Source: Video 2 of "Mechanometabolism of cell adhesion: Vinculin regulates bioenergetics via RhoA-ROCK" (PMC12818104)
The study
The authors remove vinculin, a focal adhesion protein that links the actin cytoskeleton to cell-matrix adhesions, from MDA-MB-231 human breast cancer cells, and examine the cells' energy metabolism, shape, protrusions and migration.

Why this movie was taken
It is part of the 2D migration assay and shows one MDA-MB-231 cell in which vinculin was knocked out with CRISPR/Cas9. A companion movie (Video 1) shows an unmodified parental cell. Cells were seeded on cell culture-treated plastic in complete medium and left to adhere for 6 h before filming, at 37°C and 5% CO2; migration was analysed 6-12 h after seeding. The movie is phase contrast in a single panel, with no fluorescent marker. Frames are 10 min apart and there are about 36 frames, so about 6 h; no clock is printed. The white bar at lower right is 50 µm. Playback is 7 frames per second.

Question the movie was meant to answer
How does a cell without vinculin move over a flat surface, in speed, path and shape?

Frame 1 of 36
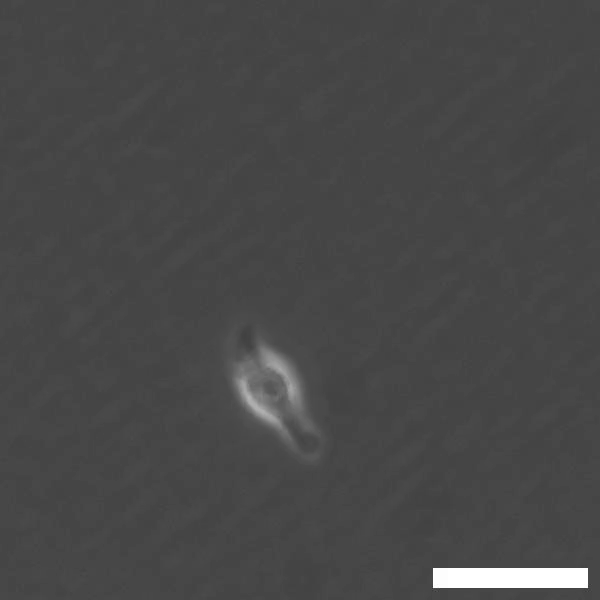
A crawling MDA-MB-231 cell normally moves by coupling actin to the surface beneath it. Actin polymerisation pushes out a lamellipodium, integrins grip the matrix proteins adsorbed to the plastic, and myosin II pulls on the adhesions until the rear lets go. Vinculin, recruited through talin as tension rises, ties actin flow to those integrins and strengthens the grip. In other cell types, losing it lets actin slip past adhesions, weakens traction and often speeds up adhesion turnover. This cell lacks vinculin, so the movie asks whether it can still build a front, hold a direction and release its rear, all of which consume ATP.

About 6 h after seeding, the cell is attached but only modestly spread. It is a spindle roughly 50 µm long and under 20 µm wide, and the strong phase halo along its flanks shows that the central body, probably holding the nucleus, is still thick and raised. Thin, phase-dark extensions leave both ends: a short, tapering one and, opposite, a longer one with a blunt, slightly widened tip. Adhesion without vinculin is therefore possible, as talin and integrins would predict. No broad lamellipodium is evident, and a single frame cannot say which end will lead.

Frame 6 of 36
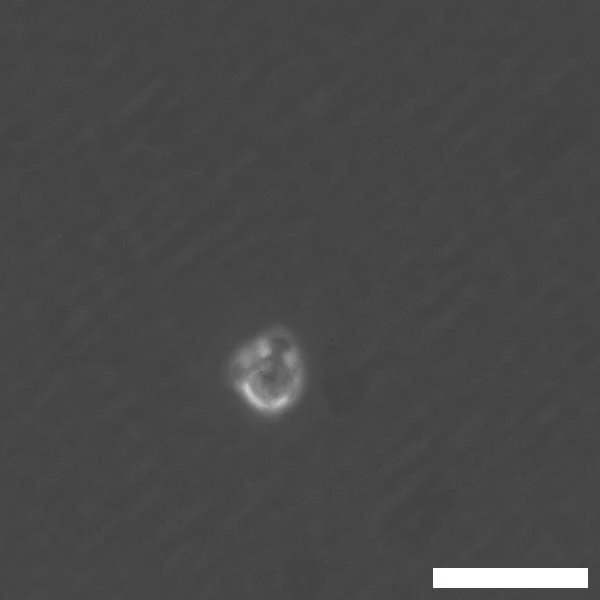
Over 50 minutes the cell repeatedly builds protrusions but keeps none of them, so it changes shape without travelling. Within 10 minutes both tips broaden into blunt, rounded lobes. The shorter one then withdraws while the opposite one spreads into a thin, phase-dark fan, the broadest protrusion so far. Ten minutes later that fan has gone, the body has recoiled about 6 µm away from it, and two small lobes project from the other end. The cell then contracts to a compact oval with a faint protrusion, and now sits rounded, about 25 µm across, with bright, thick lobes that could be ruffles or blebs along one side. Its body ends within a few micrometres of where it began.

The lobes could be small actin-driven sheets or blebs, in which myosin-driven pressure lifts membrane off the cortex; phase contrast does not separate them. In seconds-scale films from this study, rounded vinculin-null cells bleb, and similar dark lobes come and go within about 20 s, so each frame here may catch a different set. Either way none becomes a lasting foothold, as weak anchorage without vinculin would predict. Mitotic rounding could look similar, though the continued protrusion makes it less likely.

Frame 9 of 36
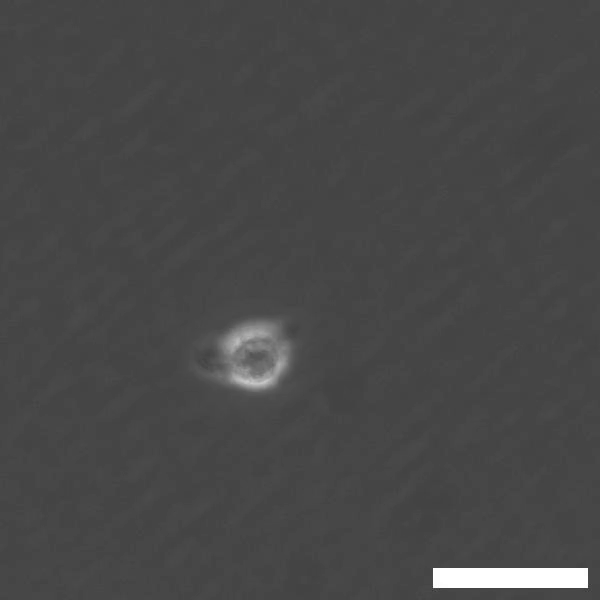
The cell is still rounded, but it now puts out a protrusion twice on the same side, so its polarity may be less random than the first 50 minutes suggested. A small, phase-dark lobe appears within 10 minutes. Ten minutes later it is no longer distinct and the cell is a smooth, thick oval whose edge lies near the lobe's former tip, so the lobe either retracted or was taken into the body. By the current frame a larger lobe extends about 10 µm from that side, and a small nub projects from nearly the opposite one.

The body shifts about 8 µm, nearly all of it in the last 10 minutes and obliquely to the larger lobe, so the lobe's pull alone does not explain the path. Protrusion may favour this side because some adhesion or signalling survives there, or because the cortex is weak there and blebs easily. The tall, bright-rimmed body suggests that contractility outweighs spreading, consistent with weak anchorage without vinculin. Renewed protrusion without a visible cleavage furrow makes division less likely still.

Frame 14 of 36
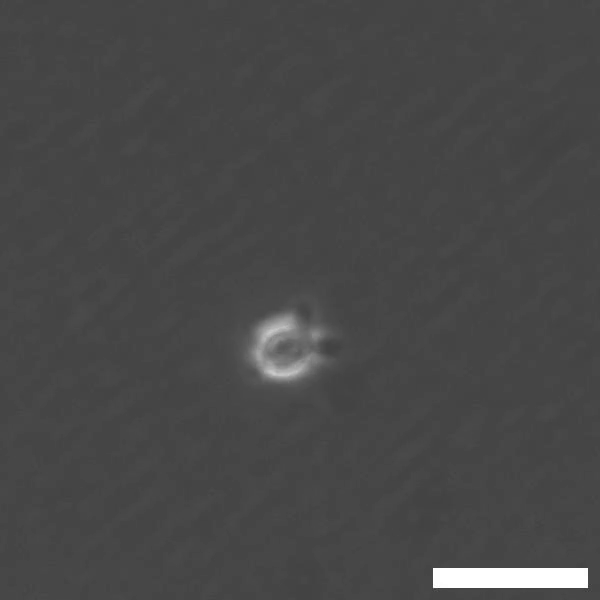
The cell reverses polarity and completes its first clear crawling step, so the earlier hint of a remembered front does not hold. The large lobe splits into two smaller ones and shrinks, while the side opposite extends. By 30 minutes the cell is a two-ended spindle about 40 µm long, with a thin lobe at each end, as if two fronts were competing. Over the next 10 minutes the old end retracts about 15 µm, the new end stays in place and broadens, and the body moves into it. The cell then rounds up again, about 10 µm from where it was, with two separate lobes on the leading side.

The new front therefore held while the rear let go, so adhesion without vinculin can support a step, probably through talin-linked integrins and myosin II contraction. The rear's quick release fits weak anchorage, though parental tails also snap back. The split front suggests that protrusion is still poorly focused.

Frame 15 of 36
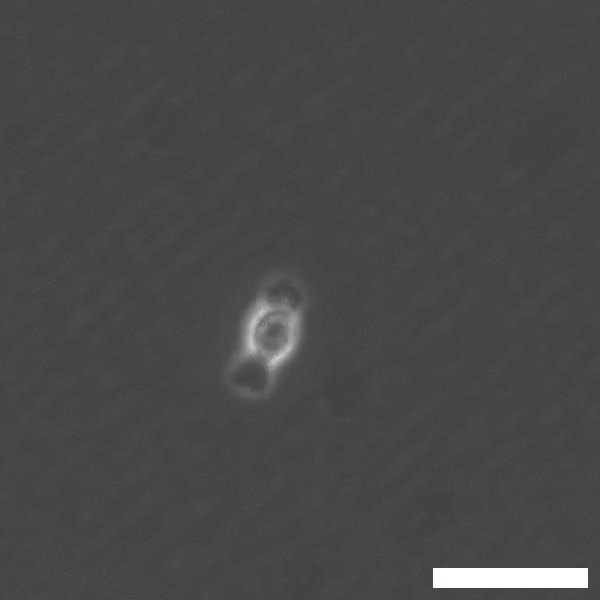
The cell loses the single leading side it had just gained and becomes two-ended again, so its crawling step does not turn into sustained travel. Within 10 minutes, one of the two leading lobes withdraws. The other, or a replacement close to it, broadens to about 10 µm, while a new lobe of similar width spreads from nearly the opposite side. The thick, rounded body narrows between them and the whole cell lengthens to about 40 µm. Its body shifts about 7 µm, partly through shape change, and away from the lost lobe.

Both lobes are blunt and phase-dark, which fits either blebs or small actin sheets. In seconds-scale films of other vinculin-null cells from this study, similar dark lobes shift from side to side within about 20 s, so the opposed pair need not have lasted the whole interval. If both grip, they pull on the body in opposite directions, which would stall it. Without vinculin, neither may hold firmly enough to dominate, but parental cells can also become bipolar.

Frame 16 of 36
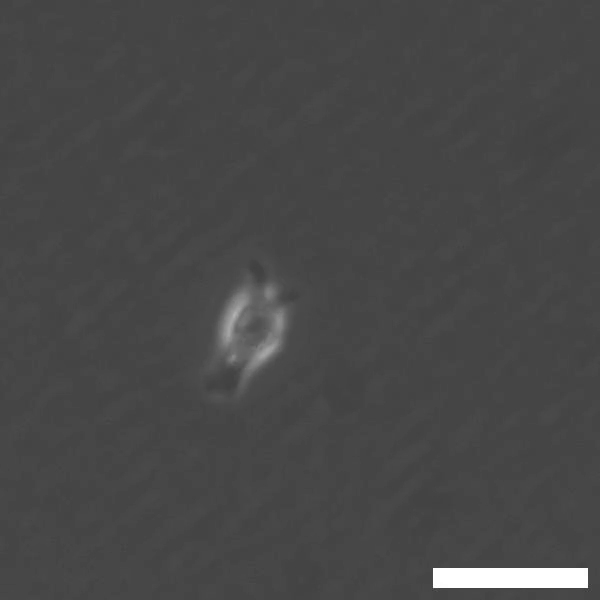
The cell breaks the two-front stalemate sideways. Over 10 minutes its body moves about 6 µm, mostly across its long axis, instead of committing to either end. The broad lobe at one end is rebuilt about 8 µm further over on that same flank. The opposite lobe gives way to two narrow, phase-dark extensions: one reaches out toward the new side, while the shorter stays close to where the old lobe lay. That near-stationary remnant suggests real cell movement more than a shift of the whole field.

The shorter extension could be a retraction remnant still held by talin-linked integrins, and the other a fresh protrusion. The body's halo is weaker and the cell slightly longer and wider, so it may be flattening, though a focus change could dim the halo too. Two opposed fronts therefore need not stall the cell, as I suggested earlier. They can turn over together and carry it off-axis, which probably favours a meandering path, though one step cannot show that vinculin loss is the cause.

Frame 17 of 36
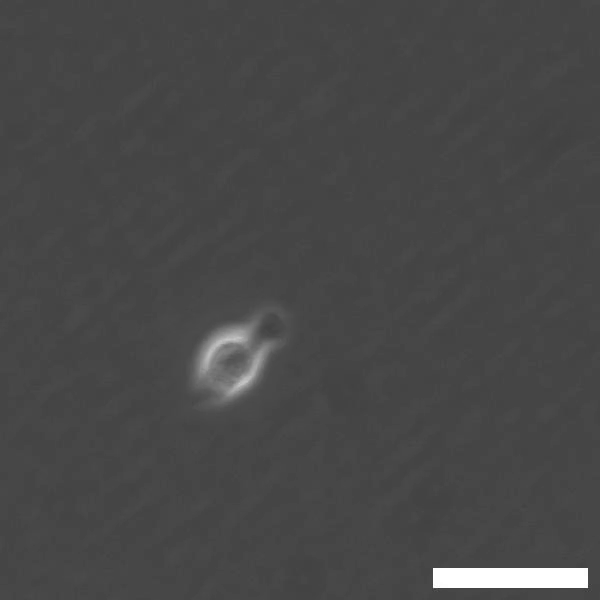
The cell resolves its two-ended state by committing to the broad lobe, and makes its largest step so far in these notes. Its body moves about 14 µm in 10 minutes (roughly 1.4 µm/min) into the area that lobe covered. The outer edge there advances only a few micrometres, leaving a small, faint lobe ahead of the body. Both narrow extensions at the opposite end are gone, and that end now lies about 15 µm further in.

The broad side therefore probably gripped well enough, through talin and integrins, for myosin II to pull the body forward and free the rear. The body is compact and bright-rimmed again, so any flattening was brief. Behind it, a dark, rounded lobe about 10 µm wide sits on a short neck, within ground the body has just left. It could be a still-attached tail, a new opposing front, or a bleb, which its round outline and narrow neck would fit.

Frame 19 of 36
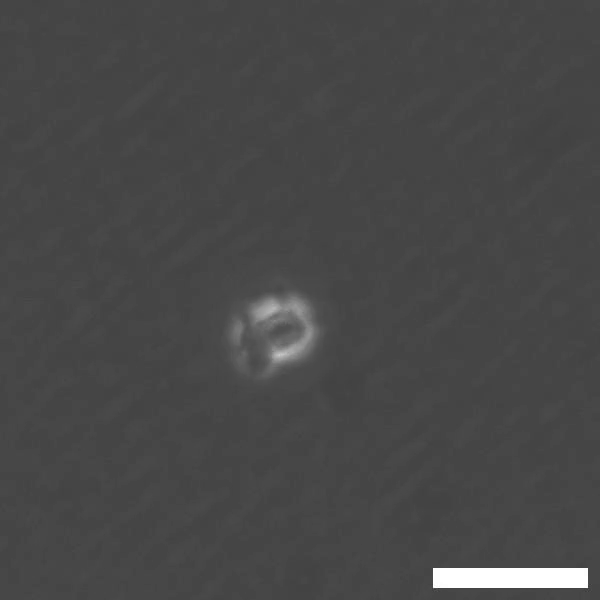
The cell reverses its previous step and overshoots, so it can grip, pull and release but does not keep its direction. In the first 10 minutes, the lobe behind the body broadens and extends outward a few micrometres while the body starts to follow. The faint lobe at the former front stays nearly in place and becomes a distinct extension, briefly making the cell two-ended. Over the next 10 minutes, that end pulls in by about 15-20 µm and the body moves roughly 14 µm (1.4 µm/min) onto the side where the broadened lobe lay, as fast as the step it cancels. The body ends about 9 µm to one side of where that earlier step began.

The lobed rear therefore became the front, although frames 10 minutes apart cannot show that it is the same lobe throughout; blebs could be replaced many times between them. Myosin II probably pulled against integrin adhesions on that side until the opposite end let go. The cell is compact again, with thick, bright lobes and a new phase-dark protrusion on its trailing flank. Quick steps that cancel out give little net travel.

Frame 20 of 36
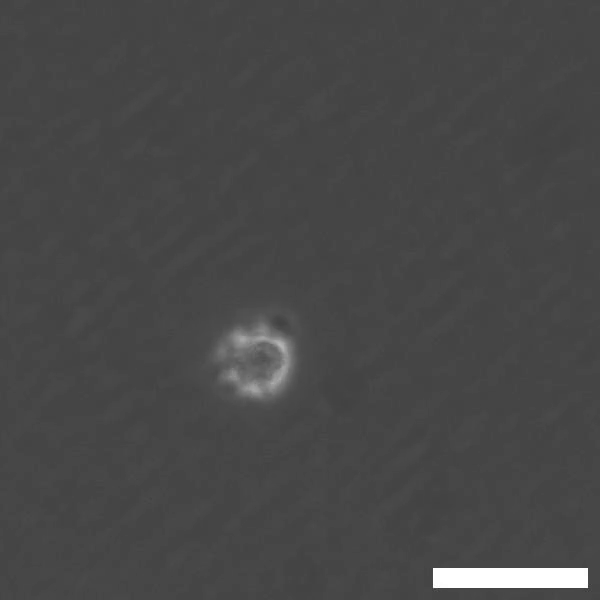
The cell turns again, toward the phase-dark protrusion that had just appeared on its trailing flank. In 10 minutes its body moves about 10 µm (roughly 1 µm/min) onto the ground that protrusion covered, while the opposite margin pulls in. That flank was therefore becoming a front, and it probably held through talin and integrins long enough for myosin II to draw the body over it. Elongating into a spindle is not needed for every step, since the cell is compact at both time points.

The cell is now a thick, rounded body about 25 µm across. The side away from the remaining dark lobe carries several bright knobs, either ruffles or contractility-driven blebs; 10-minute sampling cannot separate them. The opposite side is smooth. Beside it, a dark lobe about 6 µm wide lies on ground the body has just vacated. It could be a still-attached tail or another new front, as with the earlier trailing lobe.

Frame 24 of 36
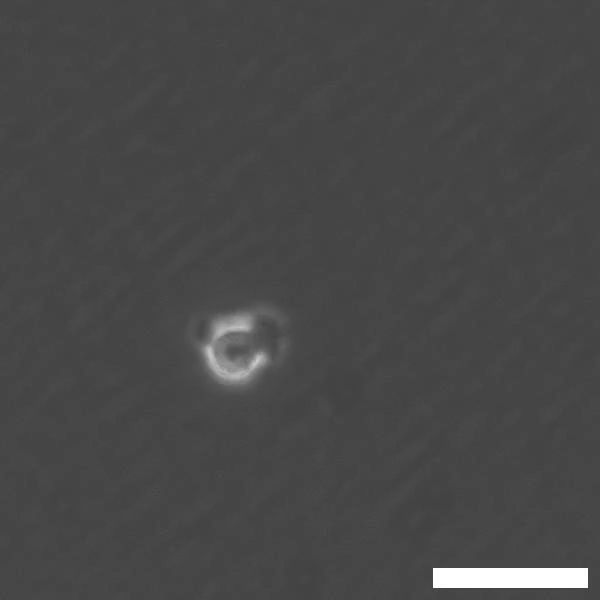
The cell keeps rebuilding protrusions but barely travels: over 40 minutes its body ends only about 8 µm from where it began. In the first 10 minutes, the dark lobe beside it disappears, most of the bright knobs smooth out, as expected of short-lived ruffles or blebs, and a small ragged protrusion remains on the side the knobs occupied. A broad, thin arc then spreads near the lost lobe's site, with a smaller rounded lobe opposite. The opposite lobe vanishes next, and the arc narrows to about 6 µm before widening into a fan.

The site of the lobe left unresolved at frame 20 therefore protrudes again and again. Local adhesions or signalling may mark it, or the cortex there may be weak and bleb repeatedly. The body does not follow: it shifts about 4 µm in the first 10 minutes, little over the next 20, and about 4 µm in the last 10, away from the fan and toward a new small lobe.

Protrusion thus continues with poor conversion into displacement. Slippage without vinculin could explain this, as could competing protrusions or contractility holding the body compact.

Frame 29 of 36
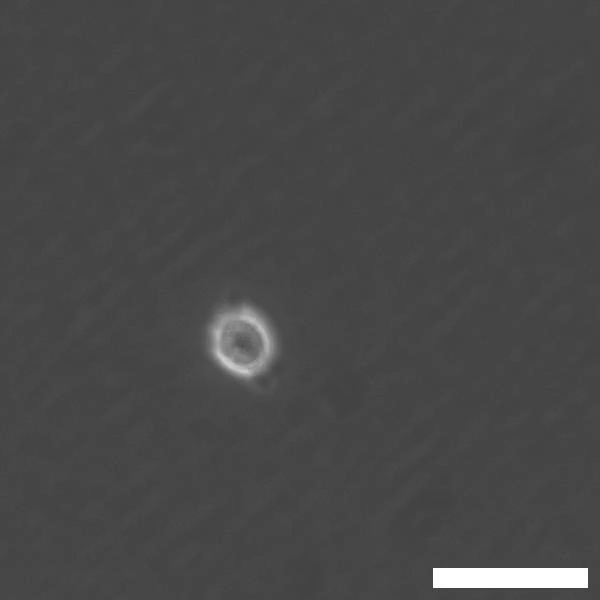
The cell goes through a full cycle of polarising, stretching and collapsing, yet after 50 minutes its body lies only 3-4 µm from where it started. The fan withdraws within 10 minutes, and knobby protrusions appear on the opposite side, where the small lobe was. By 20 minutes that side carries a long, phase-dark lobe, with a smaller one at the other end. The cell then becomes a two-ended spindle about 45 µm long. Ten minutes later it has contracted to a smooth, thick oval about 20 µm across.

The collapse is lopsided. The end that had carried the long lobe pulls in by about 10 µm, while the cell edge at the other end hardly moves and the body shifts about 7 µm toward it. The larger protrusion therefore did not win: its anchorage probably yielded to myosin II while the smaller end held, so lobe size does not predict grip. Weak adhesion without vinculin could explain the yielding, although a surge of contractility would look the same.

A roughly 5 µm lobe now appears close to that second tip, while the body shifts about 4 µm away from it. It could be fresh protrusion, a bleb, or a remnant hidden until now by the bright rim.

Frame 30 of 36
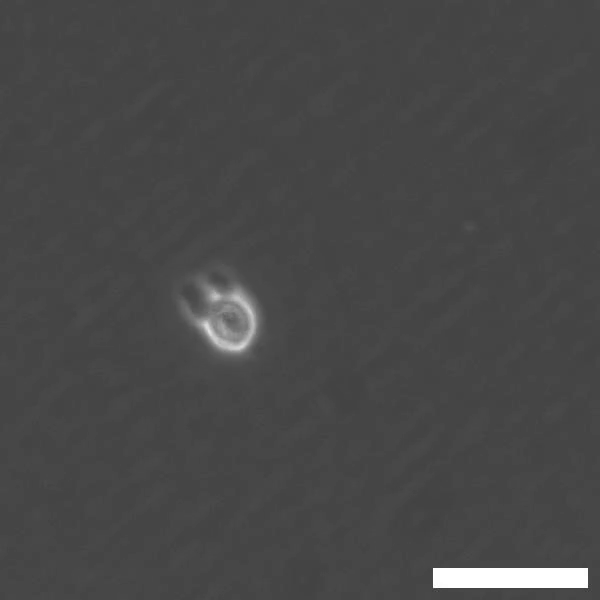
The cell repolarises away from the small lobe and moves on, taking a second consecutive step in the same direction. Its body travels about 8 µm in 10 minutes (0.8 µm/min), following a roughly 4 µm shift the same way. The rear margin advances by a similar distance, so this is movement rather than just a change of shape. The small lobe is gone from the rear, which makes a short-lived attachment, a bleb or a losing protrusion more likely than a renewed front.

At the leading side, two thin, phase-dark lobes, each about 8-10 µm across, now spread with a thick, bright ridge between them. Protrusion has therefore restarted quickly after the collapse, again as a split front; whether actin assembly or cortical pressure drives it cannot be told from phase contrast. Lobes and step both appear within one interval, so it is unclear whether the lobes pulled the body or spread as it arrived. Vinculin loss evidently does not prevent brief persistence, and the rear still releases readily.

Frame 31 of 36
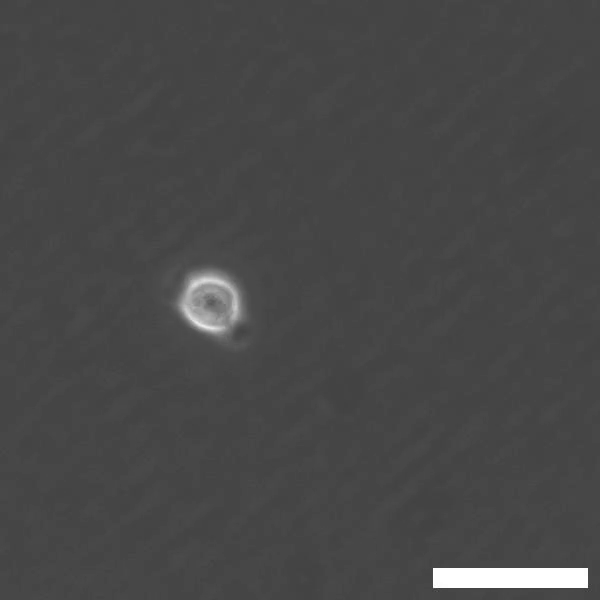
The cell takes a third step the same way, and its body moves onto the ground the two leading lobes had covered. The body travels about 9 µm in 10 minutes (0.9 µm/min), while the outermost leading margin hardly advances. That helps with the order I left open: here the lobes came first, so they probably held through talin-linked integrins while myosin II drew the body over them. The three shifts add up to roughly 20 µm in 30 minutes, the most persistent run in these notes, so vinculin loss does not abolish short-term direction-keeping.

The run may not last. The cell has rounded into a smooth, thick body about 20 µm across, and no broad lobe remains at its front. Behind it, a thin, phase-dark lobe about 6 µm wide sits on ground the body has just vacated. It could be a tail still attached there or a new opposing front; a similar lobe earlier preceded a reversal.

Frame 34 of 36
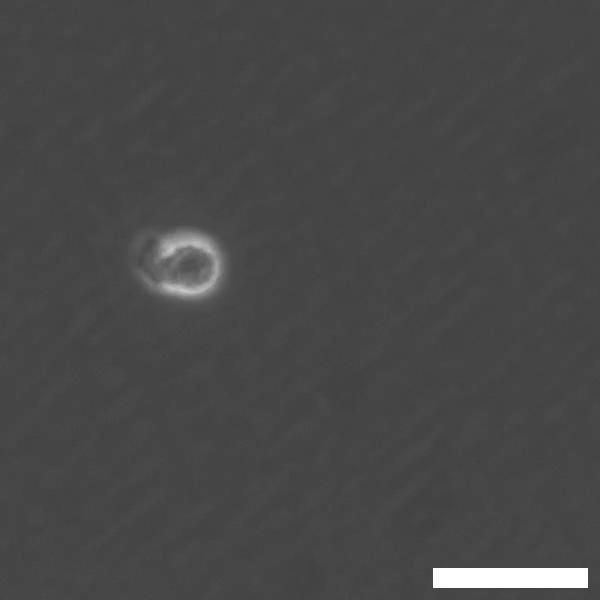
The cell briefly backs up, then resumes its run, so the trailing lobe does not bring the lasting reversal I thought possible. In the first 10 minutes the body slips about 5 µm toward that lobe, while a thin, phase-dark front roughly 12 µm wide spreads on the opposite side. The body then moves about 10 µm into the new front, even as the trailing lobe broadens to about 10 µm. In the last 10 minutes the trailing end pulls in by 15-20 µm and the body gains another 9 µm, for a net advance of about 14 µm.

The trailing lobe's growth suggests a competing front rather than just a stuck tail. The leading side probably held through talin-linked integrins while myosin II freed the rear. The cell is now compact, with a thin, crescent-shaped front about 15 µm wide. Without vinculin, persistence is possible, but it is interrupted by back-slips, which parental cells may show too.

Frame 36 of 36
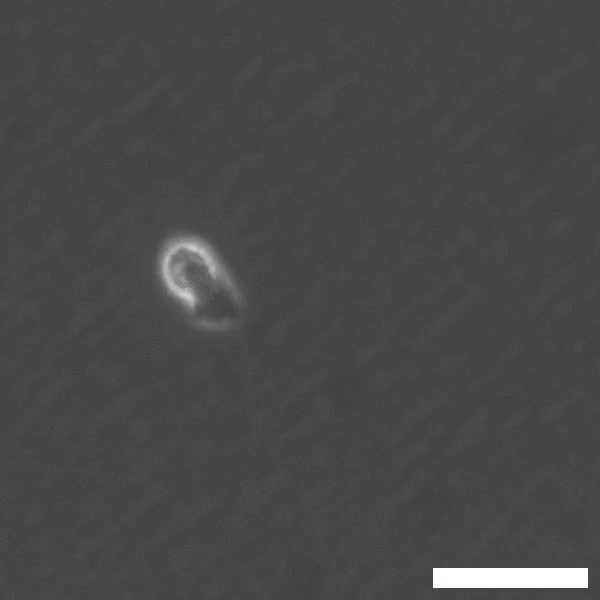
The cell drops the front it had just formed and repolarises, ending its run. In the first 10 minutes its body moves about 4 µm onto the ground of the crescent-shaped front, which disappears. Two lobes replace it off the old axis: a faint one on one flank and a darker, rounded one, about 8 µm wide, nearly opposite, on the rear flank. By the last frame the faint lobe is gone, the dark side has widened to about 15 µm, and the body has elongated and shifted about 4 µm toward it, leaving almost no net travel.

One side has won this competition, but the movie ends before a full step can test it. The round lobe could have begun as a bleb and the broader one may be a spreading front; the frames do not report actin or membrane-cortex attachment.

Overall, this vinculin-null cell still protrudes, grips and releases, with steps up to about 1.4 µm/min. It mostly stays compact, and frequent turns and reversals cancel much of its travel. Weak actin-adhesion coupling, together with contractility that keeps the body round, could explain this. Attributing it to vinculin loss needs many cells of both genotypes, and phase contrast does not report energy use.

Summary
A breast cancer cell usually crawls by polymerising actin into a front, gripping through integrins and pulling its body forward with myosin II. Vinculin normally strengthens the link between actin and adhesions; here that link is probably maintained by talin and other proteins. The cell starts as a spindle about 50 µm long (0 min), then builds and loses blunt lobes while rounding up (to 80 min). It completes its first clear step by 130 min, becomes two-ended at 140 min, takes one of its two fastest steps at 150-160 min (about 1.4 µm/min), and reverses it by 180 min with another as fast. From 190 to 230 min it protrudes with little travel; it then stretches and collapses by 270 min, mostly toward one end. Its most persistent run, roughly 270-330 min, is interrupted by one back-slip. At 350 min it has turned toward a new front at its former rear. Its body ends about 45 µm from its start, and more than half of that net travel comes from the late run.

The lobes need not be lamellipodia. Other vinculin-null cells in this study bleb, and their phase-dark lobes shift within about 20 s, so 10-minute frames cannot follow single lobes.

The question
The movie answers this for one cell. It moves in bursts: steps reach 0.8-1.4 µm/min (frames 16-17, 18-19, 30, 31), separated by stalls (frames 1-6, 20-29). Its mean speed between frames is about 0.5 µm/min, but net displacement is only about 0.13 µm/min. The path is about 190 µm long, some of it shape change, so net travel is roughly a quarter of it; many turns are near-reversals (frames 17-19) and there is one directed run (frames 28-34). The shape is mostly compact, thick and 20-25 µm across, with small, short-lived lobes and occasional two-ended spindles (frames 1, 12, 15, 18, 27).

The parental cell in Video 1 has a similar mean speed (about 0.5 µm/min) but goes straighter: net travel is about 70 µm, roughly 40% of its path. It flattens, reaches about 90 µm long and keeps broad sheet-like fronts over several frames. The contrast in shape and persistence is clear, the one in speed is not, and one cell of each kind cannot show that vinculin loss is the cause. Elsewhere the effect varies: vinculin-depleted MCF-7 cells bleb, round up and move faster in 3D (PMC5344302), whereas vinculin's binding to Arp2/3 lowers persistence in MCF10A cells (PMC11568829).

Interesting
1. Protrusion often recurs on vacated ground. One such side becomes the next front (frames 17-19), and another grows before retracting (frames 31-34). Surviving adhesions may seed it, or a weak cortex may bleb there repeatedly. I am moderately sure of the pattern and unsure of the mechanism. Test: image actin, membrane and paxillin by TIRF every few seconds, in both genotypes, to separate blebs from lamellipodia.

2. The cell alternates between stretching and compact rounding (frames 27-28, for example). Contractility may periodically overcome weak anchorage. In companion films, vinculin-null cells given the ROCK inhibitor Y-27632 are mostly elongated whereas vehicle-treated ones are mostly round, which supports a role for contractility in rounding, though not in each collapse seen here. Test: traction force microscopy with acute ROCK inhibition, plus re-expression of wild-type or actin-binding-deficient vinculin.

3. Most net progress comes late. The cell may be adapting or crawling over matrix it has deposited, or a random walk may simply have produced one run. Confidence is low. Test: track many cells for 24 h, on plastic and on fibronectin, and compare persistence with time since seeding.

